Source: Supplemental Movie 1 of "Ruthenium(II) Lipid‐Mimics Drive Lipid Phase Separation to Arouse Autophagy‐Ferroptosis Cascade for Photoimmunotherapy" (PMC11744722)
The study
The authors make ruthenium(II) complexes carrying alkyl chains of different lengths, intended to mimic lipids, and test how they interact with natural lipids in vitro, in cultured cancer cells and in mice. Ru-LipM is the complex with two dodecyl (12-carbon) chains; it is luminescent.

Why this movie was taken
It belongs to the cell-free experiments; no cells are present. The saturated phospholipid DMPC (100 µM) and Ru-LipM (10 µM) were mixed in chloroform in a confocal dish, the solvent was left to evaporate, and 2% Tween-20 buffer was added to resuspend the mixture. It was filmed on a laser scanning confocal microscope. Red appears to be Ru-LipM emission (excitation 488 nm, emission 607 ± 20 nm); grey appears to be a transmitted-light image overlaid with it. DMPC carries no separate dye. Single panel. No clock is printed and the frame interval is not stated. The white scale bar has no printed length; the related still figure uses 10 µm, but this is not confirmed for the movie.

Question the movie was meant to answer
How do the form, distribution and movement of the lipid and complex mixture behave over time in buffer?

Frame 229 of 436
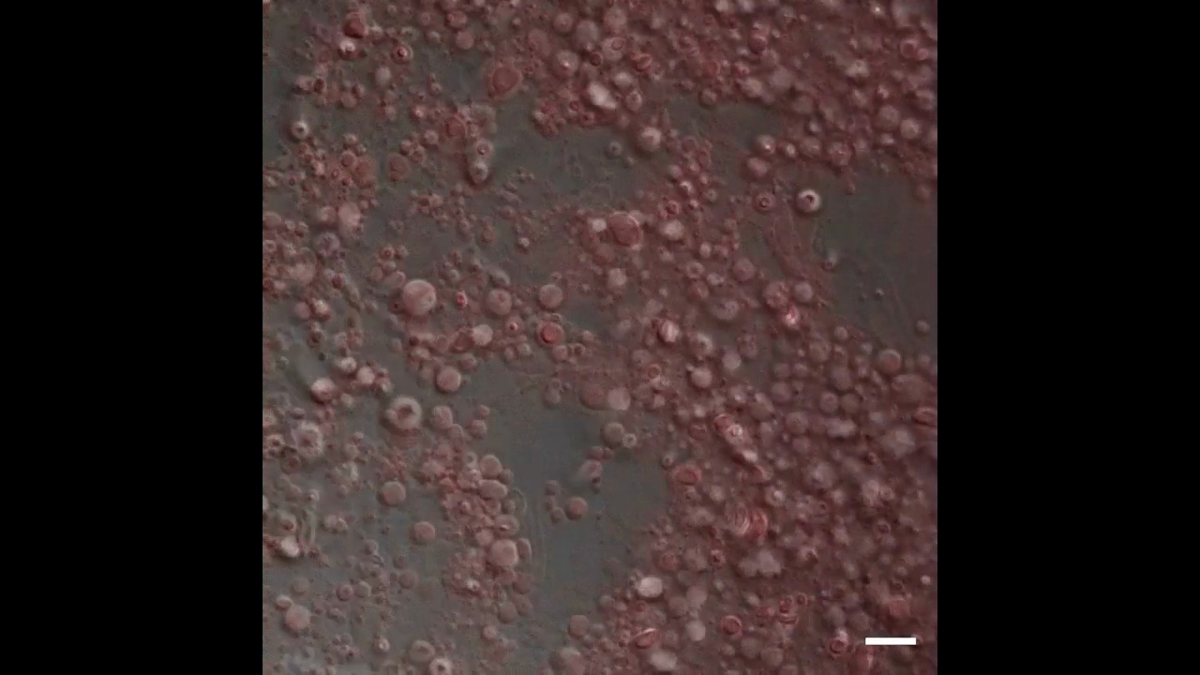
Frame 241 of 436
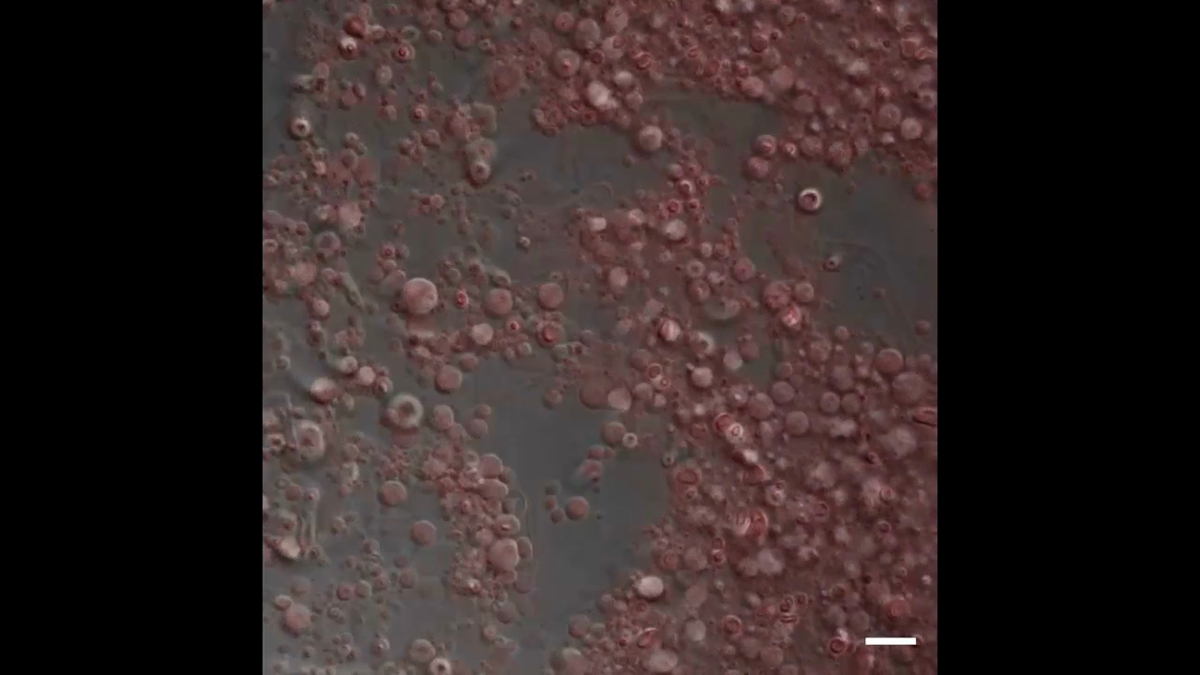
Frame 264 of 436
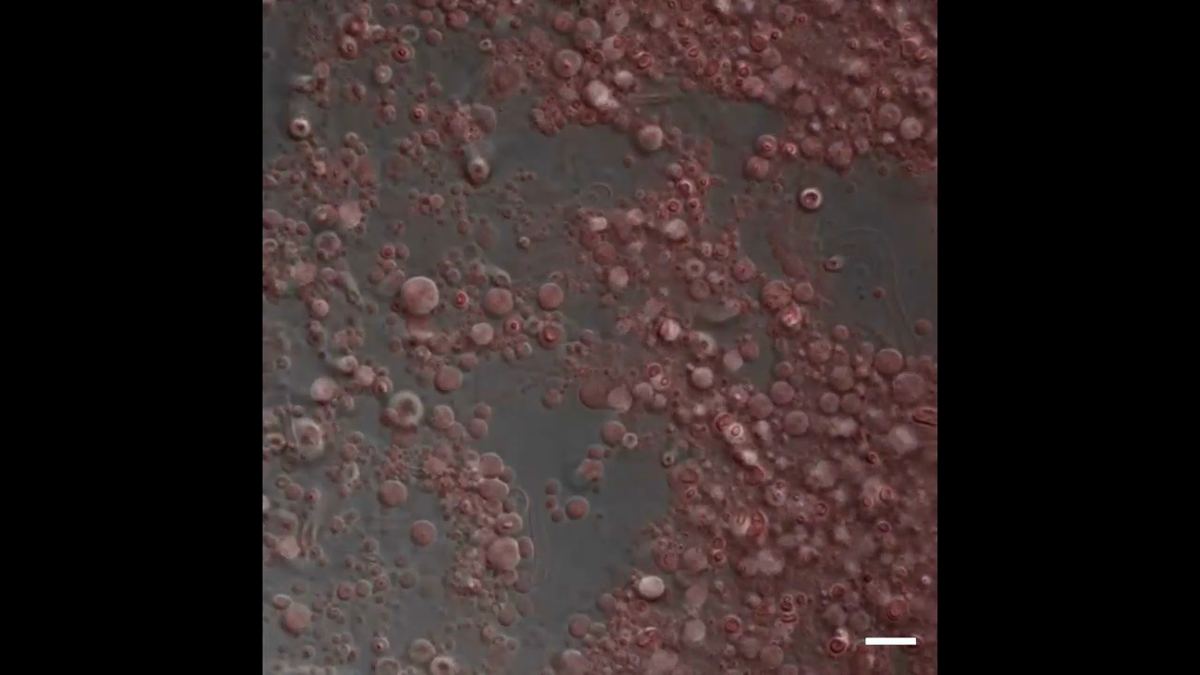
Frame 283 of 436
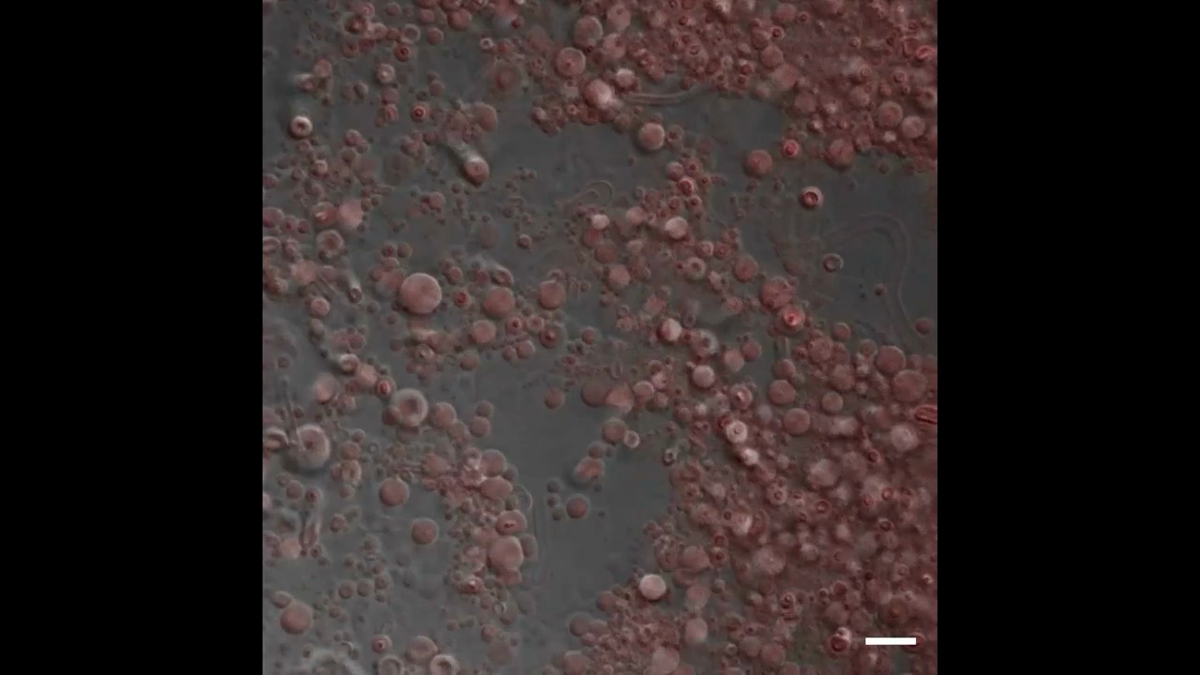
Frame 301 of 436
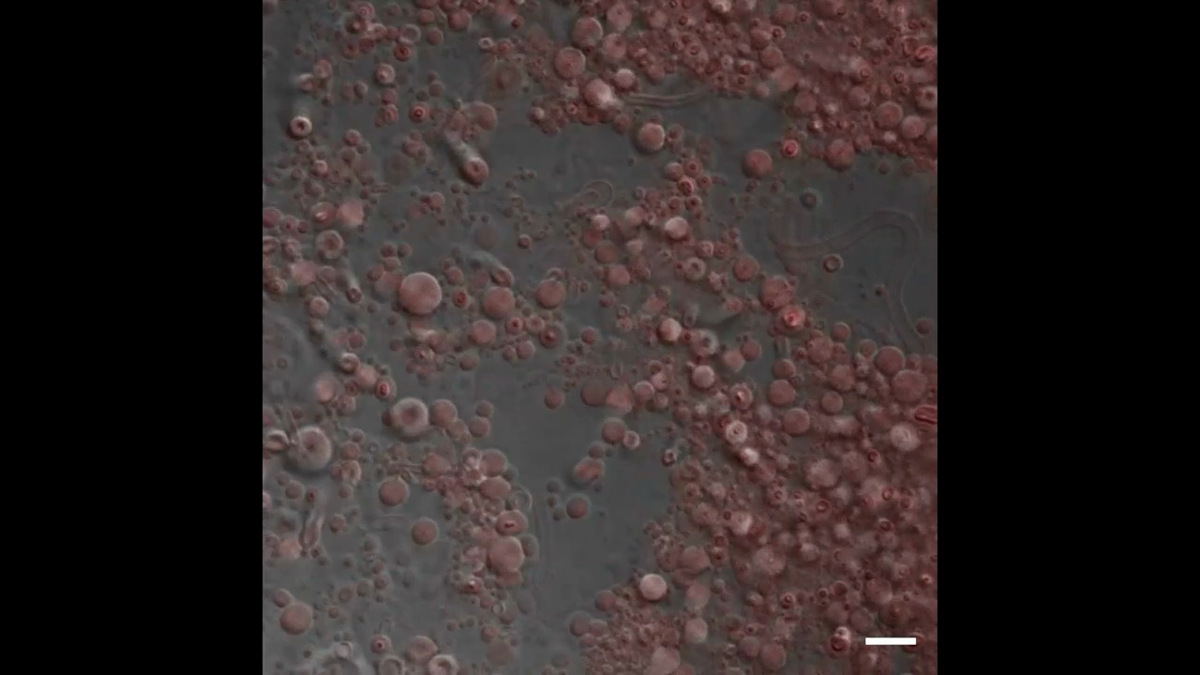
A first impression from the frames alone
A further long-lived body loses Ru-LipM emission while its transmitted-light outline stays crisp, then disappears. Seen: this body emits at 249, 262 and 264. At 274 a disc of similar size at its site is grey and almost non-emitting but still sharply outlined, and by 283 it is gone. It is away from the outer bare patch, so it appears to be a case beyond the two already noted, and it falls in the same step as one of them. No touching neighbour obviously takes it up. Established: confocal emission comes from a thin section, while the transmitted image has greater depth. A body lifting off could therefore lose emission first, although it should also blur. Inference: either a shared disturbance or refocus lifted several bodies in one step, or bodies lose the complex (to Tween-20 micelles, or by quenching) shortly before the lipid goes. The second would be an unexpected order of disassembly.

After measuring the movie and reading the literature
Lipid bodies turn grey one image before vanishing
In a film of a lipid mixed with a glowing ruthenium compound in detergent, six of twelve vanishing bodies examined were caught for one image with the glow nearly gone but a weakened outline still visible, and the film cannot tell whether the compound really left first or the microscope recorded the two signals differently.

What would decide the cause cannot be tested in this file: there are no separate channels, no stated scan order, no z-stack and no second lipid dye. What can be settled is what is seen.

Wetted with Tween buffer, the DMPC/Ru-LipM film breaks into rounded red-emitting bodies, some of which later vanish. The named body is red, about 24 units above background, through frame 273; at 274 it falls to about 8 with its outline still there; at 283 it is gone. Because each acquired image is held for about nine file frames, the grey episode is one image.

It is not alone. Of twelve vanishings chosen from strong local red losses, six have such a grey image, with outline contrast at 0.41-0.74 and emission at 0.04-0.18 of the previous value. In the other six the outline falls to 0.03-0.06 in the same step as the red. All six grey states last one image. The first reader's shared step is wrong: the outer body was grey one image earlier. In Movie 2, one of two arrowed bodies shrinks and leaves a smaller grey remnant; the other does not.

Compression makes red coarse and late, but three discs stay grey across apparent key-frames and the named disc moves with the field. The named disc has no key-frame of its own, so that control is indirect.

My inference is that bodies dissolve or lift off within about one imaging interval, and the transmitted image, which has no pinhole, shows them slightly longer than the confocal slice does; taking the channels in turn is an alternative. Three of six grey states start in the two steps when the field shifted and dimmed. Against this, the outline is not visibly blurred, the named radius hardly changes, and three cases start in other steps. Against channel order, the outline is weakened in six of six, and a weak lag test found nothing.

Loss of complex before lipid remains possible: Ru-LipM emits more with DMPC (Fig. 1D). But half the cases show no such order, and two of those even keep more red than outline.

The passages read in the paper describe mobility, fusion and Triton dissolution, not this order; Fig. 1E shows dark outlined bodies but no transition; supplement images could not be opened. Stepwise vesicle loss in Tween is known (PMC9208007). What is left is a modest question for simultaneous channels, z-stacks and a second dye.

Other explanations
1. Ru-LipM leaves, or stops emitting, before the lipid goes (about 20%). For: in 6 of 12 the outline outlasts emission; emission is about three times brighter with DMPC (Fig. 1D), so loss to Tween micelles could dim it; Movie 2 leaves a grey remnant in 1 of 2. Against: 6 of 12 lose both in one step, no grey state lasts two images, and the outline itself is weaker in 6 of 6.
2. Video-compression ghost (about 10% for the named body; under 5% for all six). For: red is stored coarsely and lags (background 6.5 to -0.2 within one held image); the grey disc has block-edged red undershoot. Against: it moves with the field; three other discs stay grey across apparent key-frames at 272 or 361. The named disc itself spans no key-frame, so this control is indirect for it.
3. Shared refocus alone (about 5%). For: drift and dimming at 265 and 274. Against: neighbours stay red and sharp; 3 of 6 cases begin in other steps (301, 355, 418).
4. Fusion or photobleaching (under 5% together): no neighbour visibly takes up the named body; bleaching would be gradual and shared.

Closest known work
Nearest opened: PMC9208007 (passages). Tween-20 remodels single POPC vesicles (permeabilisation, swelling) before lysis, and it cites Tween-driven stepwise shrinkage and bursting of giant vesicles. Same: stepwise loss of lipid bodies in Tween. Differs: submicron vesicles, other lipid, no comparison of dye with a transmitted outline. Left as new: only the one-image order, emission before outline, in 6 of 12 vanishings, cause undecided.
PMC10035035 (opened, passages): abrupt DMPC solubilisation by SDS, DDM, Triton; scattering, no imaging and no luminescent complex.
PMC12854627 (opened, passages): Triton raises membrane-dye emission before solubilisation, opposite in sign.
PMC4546172 (abstract only): transmitted image without pinhole has extended focus; but it also says such images are in temporal register with fluorescence, which favours (a) over (b) if the usual concurrent mode was used.
PMC6733941 (abstract only): multi-step detergent solubilisation of single vesicles.
Seven searches, titles and abstracts, found no report of a luminescent lipid complex lost before the outline.

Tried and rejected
Codec ghost: unlikely for the class, weakly possible for the named body. Channel-lag regression: inconclusive. Row-stripe comparison at frames 120-147: grey SD up to 3.6, red 0.12-0.16, but blocky red could not show stripes; not used. Radius fits locked onto inner rings for several bodies; used only for named, n2 and n5. Emission vs size: dim (E<10) in 34% at r 4-5 px and 0 of 6 at r 10-14 px, but probably with false circles; a hint that favours sectioning, except that the named body is in the large class. Opposite-order search: 173 automatic candidates, mostly refocus or brightness changes; 12 strongest viewed, none a clear red body without outline; 161 not viewed, so this is a weak negative.

